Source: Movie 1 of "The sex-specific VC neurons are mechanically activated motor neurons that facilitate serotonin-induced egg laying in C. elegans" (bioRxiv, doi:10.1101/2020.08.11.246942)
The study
The authors record calcium in, silence or optogenetically stimulate the cells of the egg-laying circuit (HSN neurons, VC motor neurons, vulval muscles) to test what the six hermaphrodite-specific, cholinergic VC neurons do.

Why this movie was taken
It shows VC calcium in a freely behaving adult hermaphrodite, 24 h after late L4, in the egg-laying active state, without optogenetic stimulation. The worm is between an NGM agar chunk and a coverslip. The VC neurons co-express GCaMP5 (calcium sensor) and mCherry (reference). Colour is the GCaMP5/mCherry ratio, blue low to red high. Single panel, lateral focal plane, 20X objective. Labels on the first frame mark the VC4 and VC5 cell bodies, the presynaptic terminus and the vulva; behaviour labels such as "Twitching" appear later. A "twitch" is a weak vulval muscle contraction with partial vulval opening. Fluorescence was captured at 20 Hz; playback speed is not stated. No clock or scale bar is visible in the first and last frames.

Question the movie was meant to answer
How does calcium in the VC neurons vary over time, and how does it relate to vulval movements and egg laying?

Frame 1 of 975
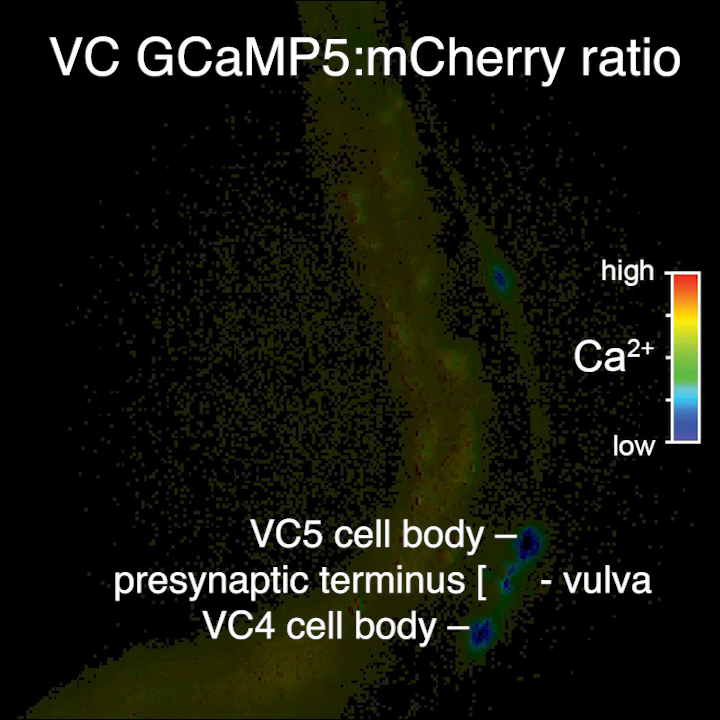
The VC neurons are at rest at this moment: the GCaMP5/mCherry ratio sits near the bottom of its scale in the VC4 and VC5 cell bodies flanking the vulva and in the presynaptic terminus between them. A third labelled cell lies further along the ventral cord beyond VC5, probably VC6, and it is also low. The broad, dim band through the body is probably autofluorescent intestine, so its ratio says little about calcium.

From other work, the serotonergic HSNs promote the egg-laying active state, a bout lasting minutes, by making the vulval muscles more excitable. VC4 and VC5 make cholinergic synapses near the vulva onto the vm2 muscles, and also contact the HSNs. Coordinated contraction of vm1 and vm2 opens the vulva and releases eggs, while weaker contractions give only twitches.

The experiment asks whether VC calcium rises before, during or after these movements, which bears on whether VC drives contraction, responds to it, or both. The muscles carry no sensor here, so their contraction must be read from movement of the vulva and its neurons. The mCherry reference helps separate calcium changes from motion. Low VC calcium inside an active state suggests that these neurons fire intermittently; no egg release is visible yet.

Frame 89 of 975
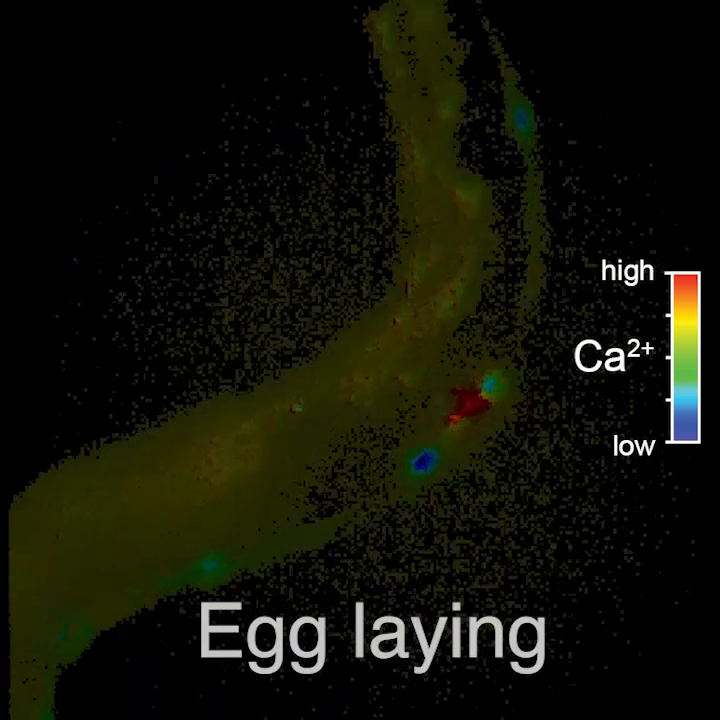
The VC neurons are now strongly active at their vulval synapses, as the authors' annotation marks egg laying. Calcium in the presynaptic terminus jumps from the bottom of the scale to the top within about four frames, starting on the side next to VC5 and then spreading toward VC4. The VC5 cell body is only beginning to rise, while VC4 and the probable VC6 remain low. Calcium probably enters at the terminus through voltage-gated channels and would promote acetylcholine release onto vm2, with the VC5 soma lagging behind.

VC4–VC5 spacing stays within a few percent throughout this jump, so the synaptic rise comes before any resolved shortening of the vulval region. That favours synaptic drive as the trigger, although a subtle early contraction could still stretch the VC processes without changing the spacing. In other work, every egg release was accompanied by a VC transient, typically peaking about 0.1 s beforehand [PMC5142809]. The egg is unlabelled, so the egg-laying call still rests on the annotation. The preceding low-calcium view is a held still, so it gives no resting duration.

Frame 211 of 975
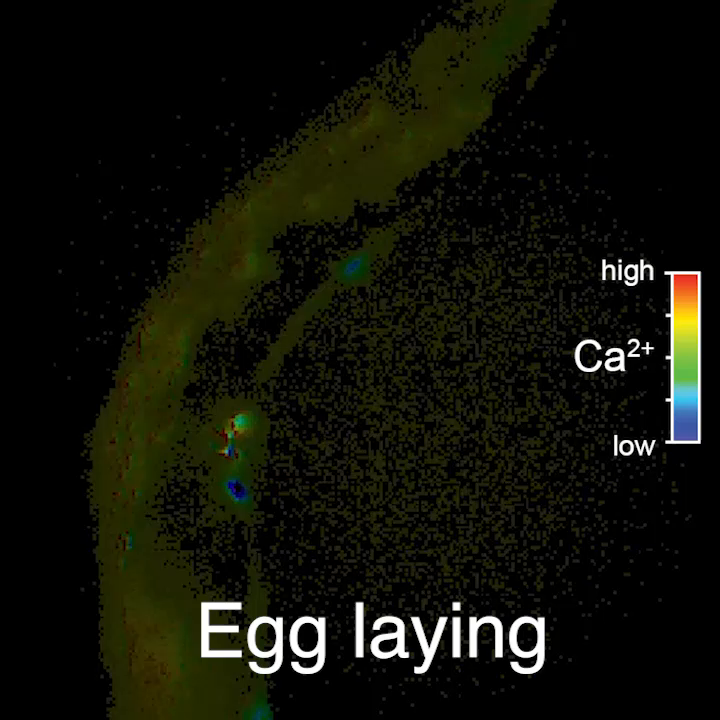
VC5's calcium transient peaks and decays, and near the peak the vulva makes an abrupt movement that probably marks its opening as the egg leaves. The VC5 cell body reaches the top of the scale shortly after the presynaptic terminus, probably because depolarization or calcium signalling spreads from the synaptic region. At that moment VC5 is briefly pushed tailward, widening VC4–VC5 spacing by about a tenth, and it recoils within two frames. This fits tissue displaced by a passing egg, although no egg is resolved. VC4 stays low, so the two flanking neurons are not active together.

The soma then falls from the top through middle values toward low-middle. The terminus, which saturates the scale, starts to fall later and ends patchy, partly from channel misalignment in such thin processes. This gradual recovery fits calcium clearance and slow GCaMP5 decay.

The ventral cord shortens first between VC3 and VC4, then by about 40% between VC4 and VC5, and last between VC5 and VC6. That tailward order is a ventral body bend passing the vulva, so the long approach of VC4 to VC5 needs no vulval muscle contraction. VC5 activity therefore peaks before the vulva reaches its most ventrally contracted phase.

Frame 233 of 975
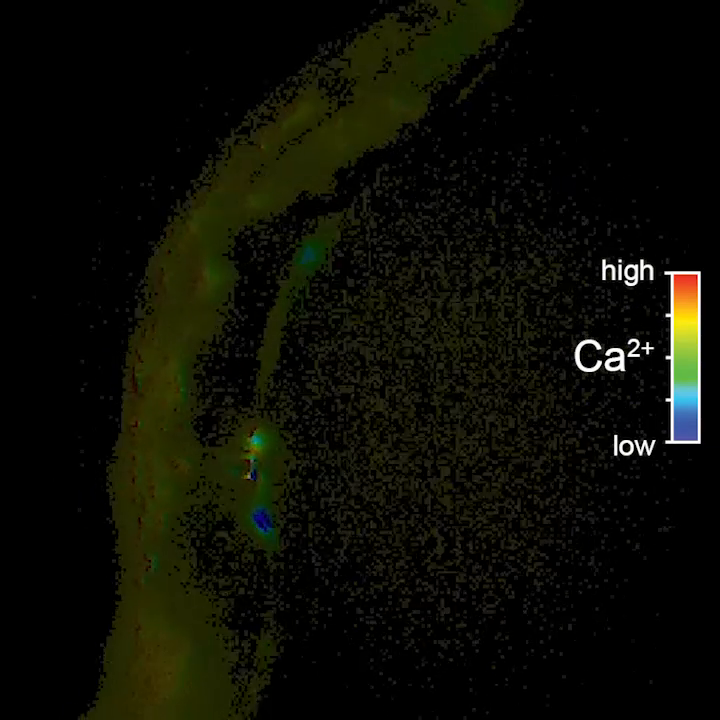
VC5 is still recovering from the egg-laying transient while the body wall around the vulva re-lengthens. Calcium in the VC5 soma slips only slightly further, to the low-middle range, so it has not returned to its starting level. The presynaptic terminus keeps a few high spots among low ones, too mixed to read as a clean decay. VC4 stays at the bottom of the scale and the probable VC6 stays low, so neither joins in as the egg-laying annotation ends.

VC4 and VC5 move apart smoothly, while the VC5–VC6 distance hardly changes and the ventral bend near VC4 eases. This gradual lengthening probably reflects body-wall muscles relaxing during locomotion, rather than a vulval twitch. It brings no new calcium rise, so modest lengthening along the cord is not enough to activate VC here. Stronger or differently directed stretch from vulval opening remains possible, and VC5 may be temporarily less responsive after its transient.

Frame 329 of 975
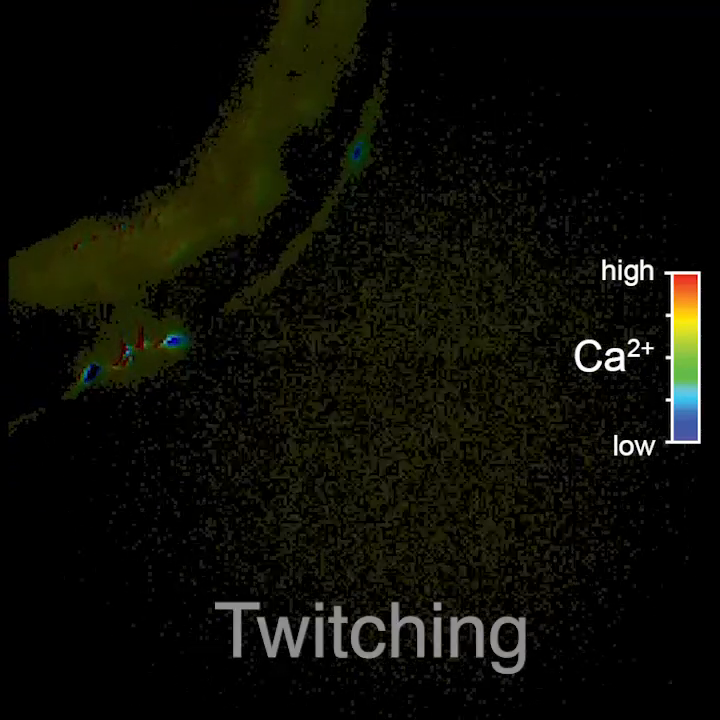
VC5 completes its recovery, its soma calcium settling back near the bottom of the scale as the worm swings from a ventral to a dorsal bend around the vulva. VC4 and the probable VC6 stay low, as does another cell, probably VC3, that briefly comes into view beyond VC4. The bend stretches the ventral cord by more than a third, first between VC4 and VC5 and then between VC5 and VC6, without any soma transient. This strengthens the view that locomotor stretch alone does not activate VC.

As the twitching annotation appears, VC4 and VC5 have already drawn back by about a tenth from their widest while VC5–VC6 stays long. Weak vulval muscle contraction could contribute, but the next ventral bend would also reach VC4–VC5 first. High streaks in the presynaptic branches lengthen steadily over the last few frames, so synaptic calcium is probably starting to rise here, just after maximal stretch, even though channel misalignment makes the first flecks unreliable. A twitch can therefore begin while the VC5 soma is still at rest.

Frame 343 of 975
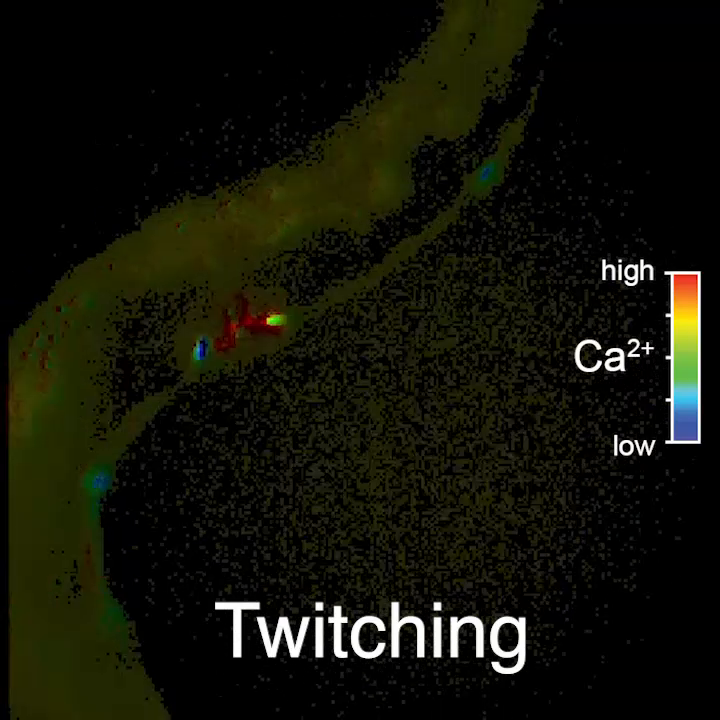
VC5 fires again during the annotated twitch, so a weak vulval event can be accompanied by strong VC activity even though no egg-laying label appears. Calcium fills the presynaptic branches to the top of the scale first, and the VC5 soma follows, climbing from low to upper-middle values. VC4, VC6 and the probable VC3, now in view, stay low. The sequence again suggests that activity begins near the vulval synapses and then reaches the soma.

VC4 and VC5 draw roughly 15% closer as calcium climbs, while VC5–VC6 length barely changes. This fits local vulval muscle contraction, but a ventral bend arriving from VC3's side would shorten the cord in the same order. The change is smooth, without the abrupt widening and recoil seen during egg laying. VC5 may be releasing acetylcholine that reinforces the contraction, or the contracting muscles may be exciting VC5 mechanically; the overlap leaves both possible. What separates a twitch from egg release therefore cannot simply be whether VC5 is active.

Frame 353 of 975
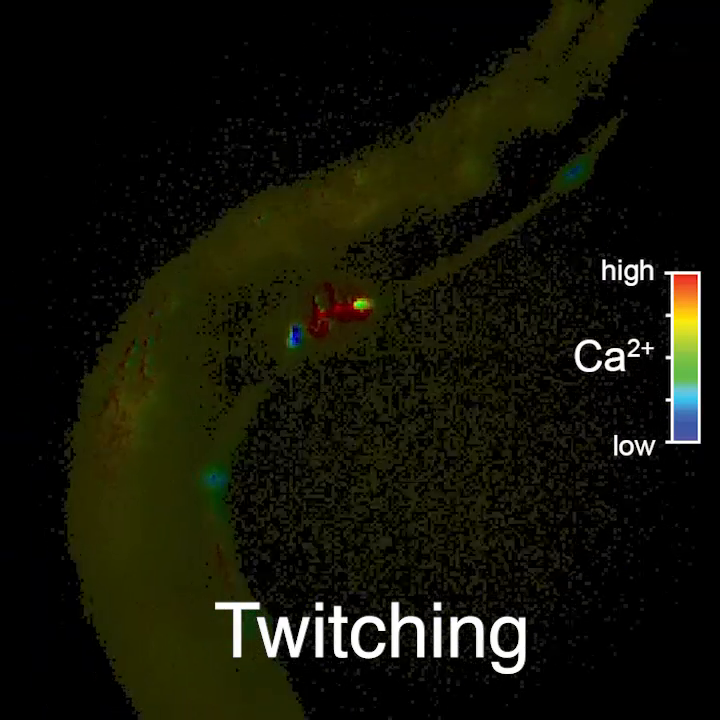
VC5 stays active through the continuing twitch rather than firing one brief pulse: calcium remains at the top of the scale throughout its presynaptic branches, while the soma stops climbing and holds at middle to upper-middle values. This plateau probably reflects continued calcium entry balancing clearance, although GCaMP5's slow decay would also prolong it, and saturation at the terminus would hide any further rise.

The vulval region tightens a little more, with VC4 and VC5 drawing gradually closer by a further twentieth or so and the branches between them bunching up. VC3–VC4 is already short and VC5–VC6 is only beginning to shorten, as expected if a ventral bend is travelling tailward into the vulva. Vulval muscle contraction may add to this but cannot be separated from the bend here. Because calcium was already high, acetylcholine from VC5 could be reinforcing any contraction, but earlier shortening leaves feedback possible. VC4 remains low despite flanking the same region, so any mechanical feedback does not excite both neurons equally.

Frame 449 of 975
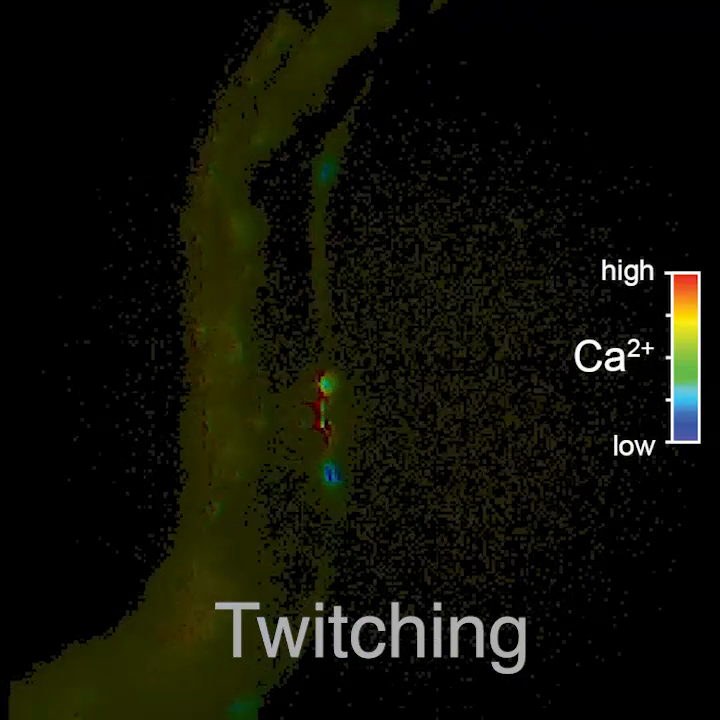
VC5's calcium peaks and then falls as a ventral bend passes the vulva, and the twitch annotation fades as that bend leaves. The earlier plateau was only a pause: the soma climbs again to upper values, then declines steadily to the low-middle range. The presynaptic branches stay high longer, with low streaks appearing late, so the soma again recovers first. VC4, VC6 and the probable VC3 stay low.

The ventral cord is shortest first between VC3 and VC4, then between VC4 and VC5, and last between VC5 and VC6. This is a bending wave travelling tailward, as in forward crawling, and it can explain much of the VC4–VC5 shortening.

VC5's soma peaks when VC4 and VC5 are closest and falls as they separate by about a third. In other work, VC and vulval muscle activity are phased with body bends, and transients without egg release peak later in the bend, nearer full ventral contraction, than those with egg release [PMC5142809]. Shared locomotor timing, synaptic drive or mechanical feedback could all explain this match.

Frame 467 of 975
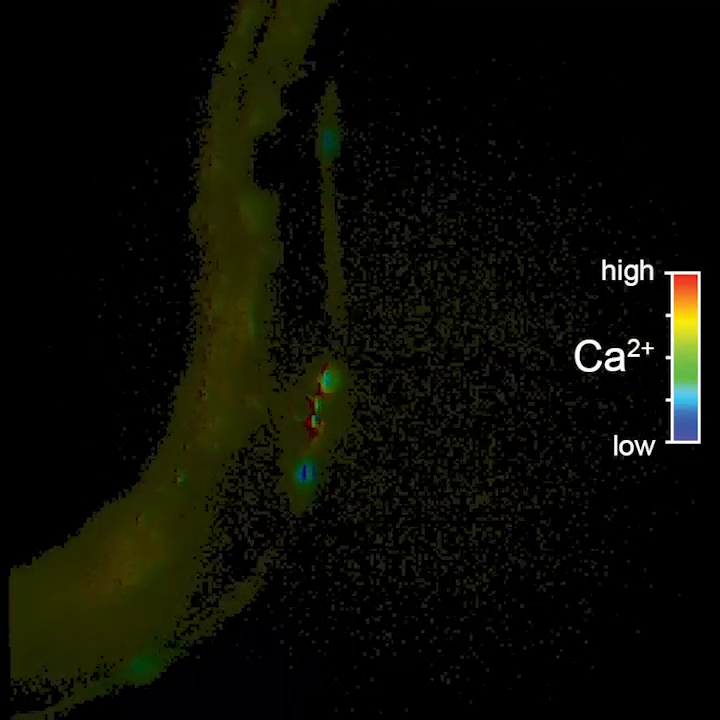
VC5 keeps recovering after the twitch as the trailing dorsal bend moves up to the vulva. Its soma eases only slightly further within the low-middle range, while the presynaptic branches break into more low and middle spots among persistent high ones. Clearance is therefore probably reaching the synaptic region last, as after egg laying. High ratios there need not mean continued acetylcholine release, since GCaMP5 decays slowly and the thin branches are sensitive to channel misalignment. VC4, VC6 and the probable VC3 stay low.

The ventral cord lengthens smoothly, by just over a tenth between VC5 and VC6 and somewhat less between VC4 and VC5, while VC3–VC4 barely changes. This graded, tailward lengthening fits body-wall muscles relaxing behind the ventral bend. Any vulval muscle relaxation is hidden within it, so the end of the twitch rests on the annotation disappearing. No new VC5 transient follows, which again argues against locomotor stretch alone as its trigger, although VC5 may still be less responsive.

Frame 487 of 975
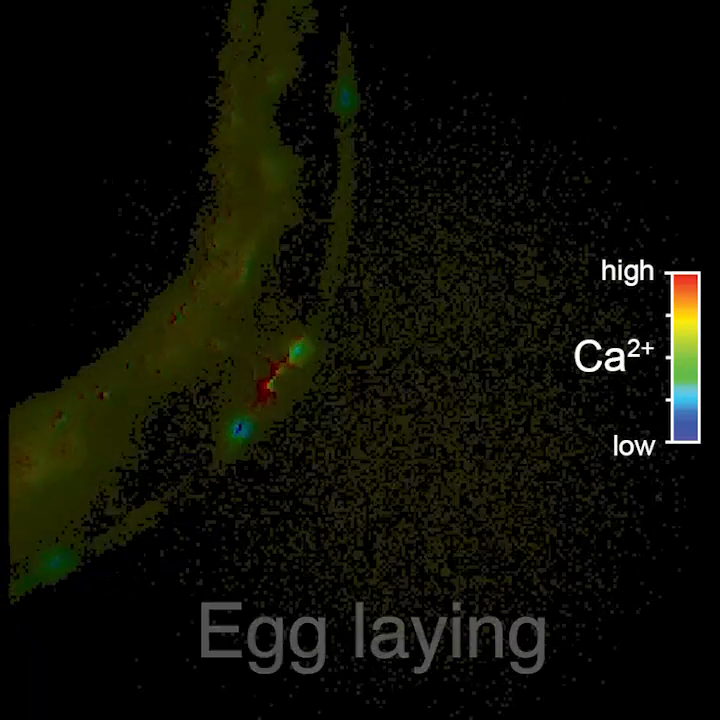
VC5's presynaptic branches enter a second annotated egg-laying event with calcium high again, before the soma shows any clear new rise. The low and middle spots among them give way to a more continuous high signal that broadens toward VC4, while the VC5 soma stays in its low-middle range and VC4, VC6 and the probable VC3 stay low. This probably reflects renewed synaptic calcium entry on top of an incomplete recovery, with the soma yet to follow as in the earlier events. I was therefore too quick to read the spots as clearance; they may have been channel misalignment, and rotation of the branches could explain some of this change too.

VC4–VC5 spacing hardly changes, so no vulval contraction is resolved before the label, and no egg can be seen. VC5–VC6 lengthens slightly while VC3–VC4 shortens by about a tenth, as the dorsal bend moves tailward and the next ventral bend probably approaches. Egg laying may thus again be timed to locomotion, but whether VC5 activity precedes contraction remains unresolved.

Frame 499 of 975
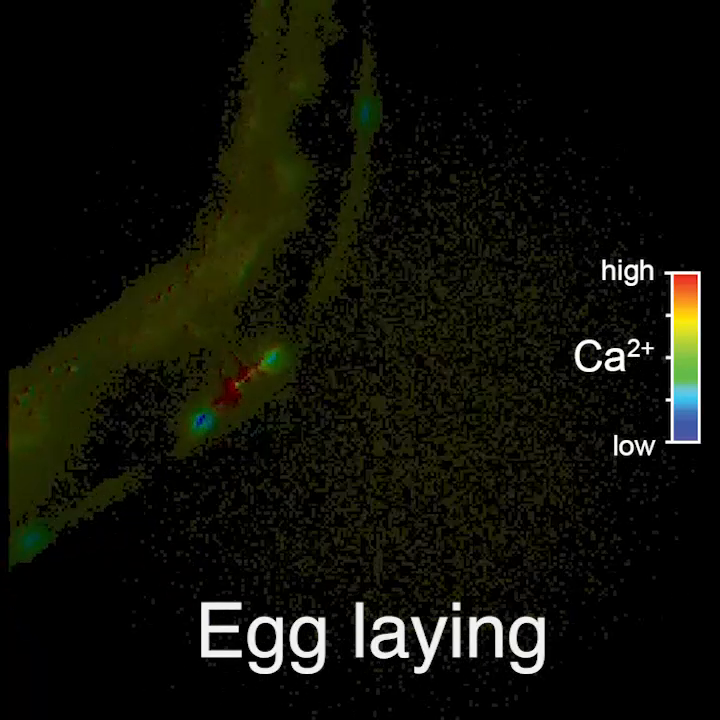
VC5 keeps its calcium high at the vulval synapses as the egg-laying label comes fully on, but the activity has not yet reached its soma. The presynaptic branches stay near the top of the scale and look slightly more continuous, while the VC5 soma holds in its low-middle range. VC4, VC6 and the probable VC3 remain low to low-middle. The terminus may be sustaining local calcium entry, but slow GCaMP5 decay from the twitch transient could also hold it high, so renewed acetylcholine release is less certain than I suggested.

The ventral cord shortens by nearly a tenth between VC3 and VC4 and by about a twentieth between VC4 and VC5, while VC5–VC6 lengthens slightly. The body straightens at VC4 as the dorsal bend moves tailward, so the next ventral bend is probably approaching the vulva. That smooth, graded change fits locomotion without requiring vulval contraction. No egg is visible, so the label remains the only evidence of release.

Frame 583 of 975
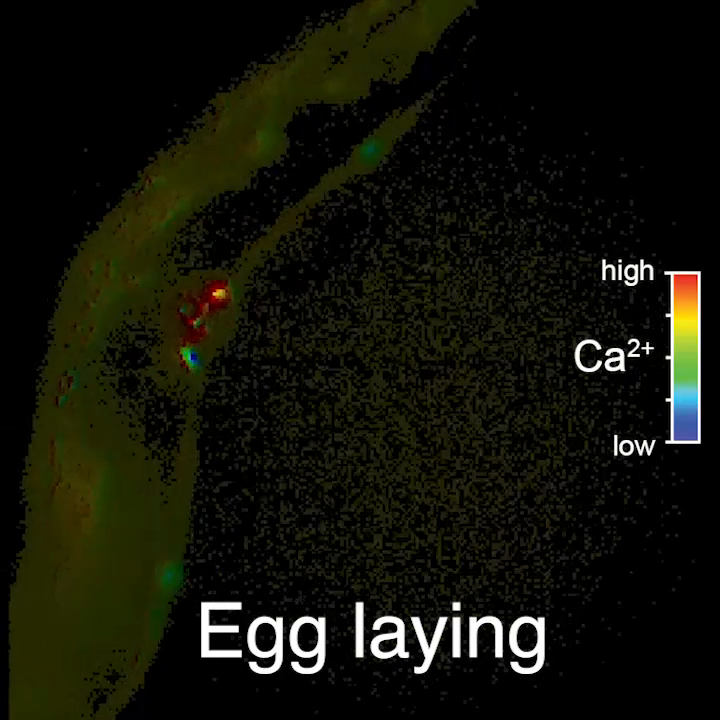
VC5 mounts a strong new calcium transient, and at its peak the vulva makes a second abrupt movement, probably as the egg passes. The presynaptic branches become full and continuous, and the VC5 soma then climbs from low-middle to the top of the scale. This supports renewed synaptic activity, so I leaned too far toward slow GCaMP5 decay in my last note. VC4 now joins: its soma rises evenly to middle values alongside VC5, without the opposed edges of channel misalignment, although defocus may inflate the rise. It then eases back behind opposed edges. VC6 and VC3 show no matching transient.

A ventral bend travels tailward, shortening VC3–VC4 first and VC5–VC6 last. Near the calcium peak, VC4 and VC5 stop approaching and lose focus, then snap together by 15–20% within two frames and come back into focus, while VC5 springs away from VC6. The first egg-laying event had a similar recoil, whereas the first twitch showed none. The vulva was therefore probably held open and then closed, although no egg is resolved. VC5 calcium precedes the snap, so acetylcholine could be helping the contraction that opens the vulva, with feedback perhaps prolonging activity. The neuron stays active as VC3–VC4 re-lengthens.

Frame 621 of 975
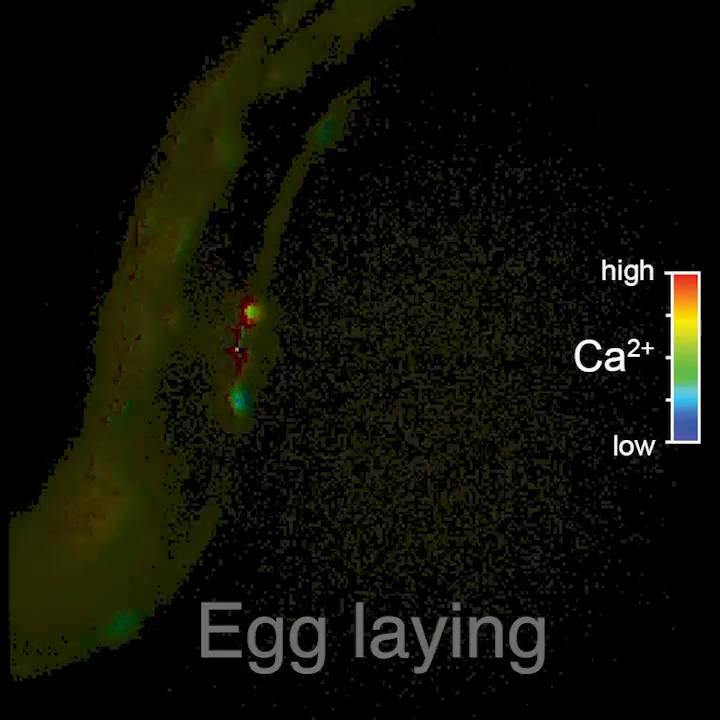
VC5 is starting to recover from its second egg-laying transient as the vulval region lengthens. Its soma calcium falls steadily from near the top of the scale to just above the middle, while the presynaptic branches stay high as they straighten and thin, so the soma again declines first. VC4's opposed edges give way to an even low-middle ratio. The edges were therefore misalignment, but VC4's calcium has not returned to the low level it held during the first twitch, which supports a modest real VC4 response. VC3 and VC6 show no transient.

VC4 and VC5 move apart smoothly by nearly 30%, twice the fractional lengthening of VC3–VC4, while VC5–VC6 shortens slightly and then levels off. The ventral bend is therefore moving tailward past the vulva. VC4–VC5 lengthened by about as much after the first twitch, so the passing bend can explain it without added vulval muscle relaxation.

The soma's decline during this lengthening fits waning synaptic drive or loss of contraction-linked feedback, and argues against simple lengthening as the stimulus. The egg-laying label fades with VC5 still elevated, so its calcium signal outlasts the annotated event, partly because GCaMP5 decays slowly.

